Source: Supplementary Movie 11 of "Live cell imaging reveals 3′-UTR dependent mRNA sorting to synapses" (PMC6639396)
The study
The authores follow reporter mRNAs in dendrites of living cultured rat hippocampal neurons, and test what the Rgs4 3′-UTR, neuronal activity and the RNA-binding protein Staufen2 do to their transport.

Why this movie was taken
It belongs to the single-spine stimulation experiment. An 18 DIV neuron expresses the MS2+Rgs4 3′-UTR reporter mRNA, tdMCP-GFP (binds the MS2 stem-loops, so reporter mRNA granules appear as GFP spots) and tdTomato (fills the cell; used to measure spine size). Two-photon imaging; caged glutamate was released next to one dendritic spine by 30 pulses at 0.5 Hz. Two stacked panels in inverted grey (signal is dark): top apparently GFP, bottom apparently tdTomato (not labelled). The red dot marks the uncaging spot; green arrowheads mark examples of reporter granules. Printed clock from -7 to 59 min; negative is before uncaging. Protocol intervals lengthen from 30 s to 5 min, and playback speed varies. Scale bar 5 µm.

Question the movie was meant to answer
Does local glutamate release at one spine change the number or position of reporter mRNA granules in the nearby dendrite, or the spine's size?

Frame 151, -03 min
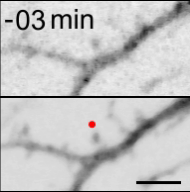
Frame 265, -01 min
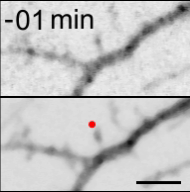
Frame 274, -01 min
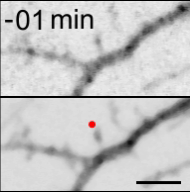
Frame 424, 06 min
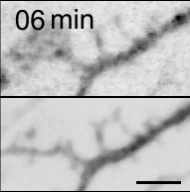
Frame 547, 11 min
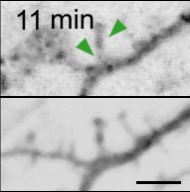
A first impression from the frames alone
A process grows beyond the stimulated spine's head, and its forked tip briefly meets or overlaps a neighbouring protrusion. Seen: between -1 and 2 min the tdTomato-filled spine gains a process with a broad or T-shaped tip. By 6 min the tip is forked and one arm seems to bridge to the neighbouring protrusion. By 8-9 min the bridge is gone, while the original head has not clearly widened. Known: spine head protrusions form after glutamate in other hippocampal preparations. Inference: the synapse may respond by exploring rather than enlarging, and two protrusions of one dendrite may touch the same axon or each other. Caveats: the spine already looked longer at -2 to -1 min, the uncaging mark hid the area beyond its tip, focus changed across the gap, and the 6 min frames are probably one held image.

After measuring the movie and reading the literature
Stimulated spine sprouts a forked finger
In the one filmed spine, the first image after nearby glutamate release shows a new finger about 2 µm long beyond the spine head, which forked, seemed to touch a neighbouring protrusion in one image, almost withdrew by 18-20 min and then reappeared as a thin thread, while the head itself hardly widened.

Three tests the causal claim needs cannot be run here: mock uncaging, a second stimulated spine and a presynaptic marker. What follows concerns one spine in one movie.

The spine really changes shape. Before uncaging it reaches about 2.5 µm from the dendrite, 3.2 µm in the last image. In the first image afterwards it reaches 4.2 µm, and it stays near 4.3 µm to 8 min with a broad, T-shaped or forked tip. The beyond-head signal exceeds every pre image in 13 of 13 images from 2 to 12 min. The red mark did not hide the process: pixels never covered by it are empty before and filled after, and the unmasked GFP panel changes too. The images are projections of z-stacks, so a focus shift is a weak explanation.

The process does not simply persist. At about 18-20 min its signal is no higher than in the last pre image; a thin extension then returns and reaches 4.8 µm at 59 min.

The head hardly grows: its tdTomato rises 1.04-fold at 2-8 min, about 1.2-fold relative to the dimming dendrite, while head plus process doubles. The paper's size measure uses one region containing the spine and plots pooled increases of twofold or more. Here such an early rise would be mostly process; the other cells cannot be checked.

The bridge is one acquisition of 48. It is above noise by two measures, 16.6 and 16.0, although the second also gives 10.5 at frame 819 beside a stub. GFP does not confirm it. A projection cannot distinguish touching from crossing, so contact is unproven.

Glutamate is the likely trigger, not the shown one. The gap step, 1.02 µm, exceeds all 10 pre steps, and the neighbour and left spine do not grow. Against this, lengthening began one image earlier, 1 of 36 later steps is as large, a bump enlarges on the left branch, and a GFP-rich body appears nearby in the same gap.

The biology is known. A review I opened reports filopodia-like spinules after two-photon uncaging, 880 nm long and peaking at 4 min, and protrusions directed toward glutamate; chemical LTP produces them in dissociated cultures. The source paper shows the elongated spine in Fig. 5a without comment. What remains is a long, forked example and a caution that total fluorescence can hide a protrusion.

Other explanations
1. Spontaneous motility coinciding with the gap, 25%. For: pre-uncaging lengthening to 3.18 µm; later steps of -1.14 and +0.91 µm; ever-changing neighbour. Against: 10 of 10 pre steps are at most 0.45 µm, and 33 of 37 post images exceed the pre maximum.
2. Hidden by the red dot or out of focus before, 5%. Against: never-masked pixels, unmasked GFP panel and z-projections. A process wholly outside the stack before is not excluded.
3. Laser or medium disturbance, or the arriving GFP-rich body, 10%. For: same gap, and a second bump. Against: several µm away; neighbour and left spine do not grow.
4. Bridge only: overlap or near approach 65%; brief real contact 30%; motion or processing artefact 5%. One projection at optical resolution cannot separate them.

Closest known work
Nearest opened: PMC9895827 (review). It reports Ueda and Hayashi 2013: filopodia-like spinules after two-photon glutamate uncaging in hippocampal slice cultures, reaching 880 nm and peaking at 4 min; and Richards 2005: spine head protrusions within 8 min of glutamate, directed toward it. Same: stimulus class, region, timing, structure. Left as new: one example in dissociated rat culture, about 2 µm, forked, withdrawing and returning within the hour. The primaries were not read.
PMC3656002 (opened): head protrusions after chemical LTP in dissociated hippocampal cultures, some bearing synaptic markers; no single-spine uncaging.
PMC4840984 (opened): says protrusions form within about 10 min of iontophoretic glutamate and grow toward active glutamate sources.
PMC3288094 (opened): glutamate elongates immature cortical protrusions, not spine heads.
One search for contact between protrusions of one dendrite found no match; its hits were not opened.

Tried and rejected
First length and head tracker jumped to the dendrite at right; replaced. 'Hidden by the dot' rejected with unmasked pixels. My first draft's claim that the process lasts the whole hour was withdrawn: at about 18-20 min its signal is no higher than in the last pre image. GFP confirmation of the bridge failed. Distance from process to uncaging spot is near zero but uninformative, since the spot lies just beyond the spine tip, so directed growth is not claimed. The connection test gave one other moderate value, frame 819, perhaps from a stub used as its seed.

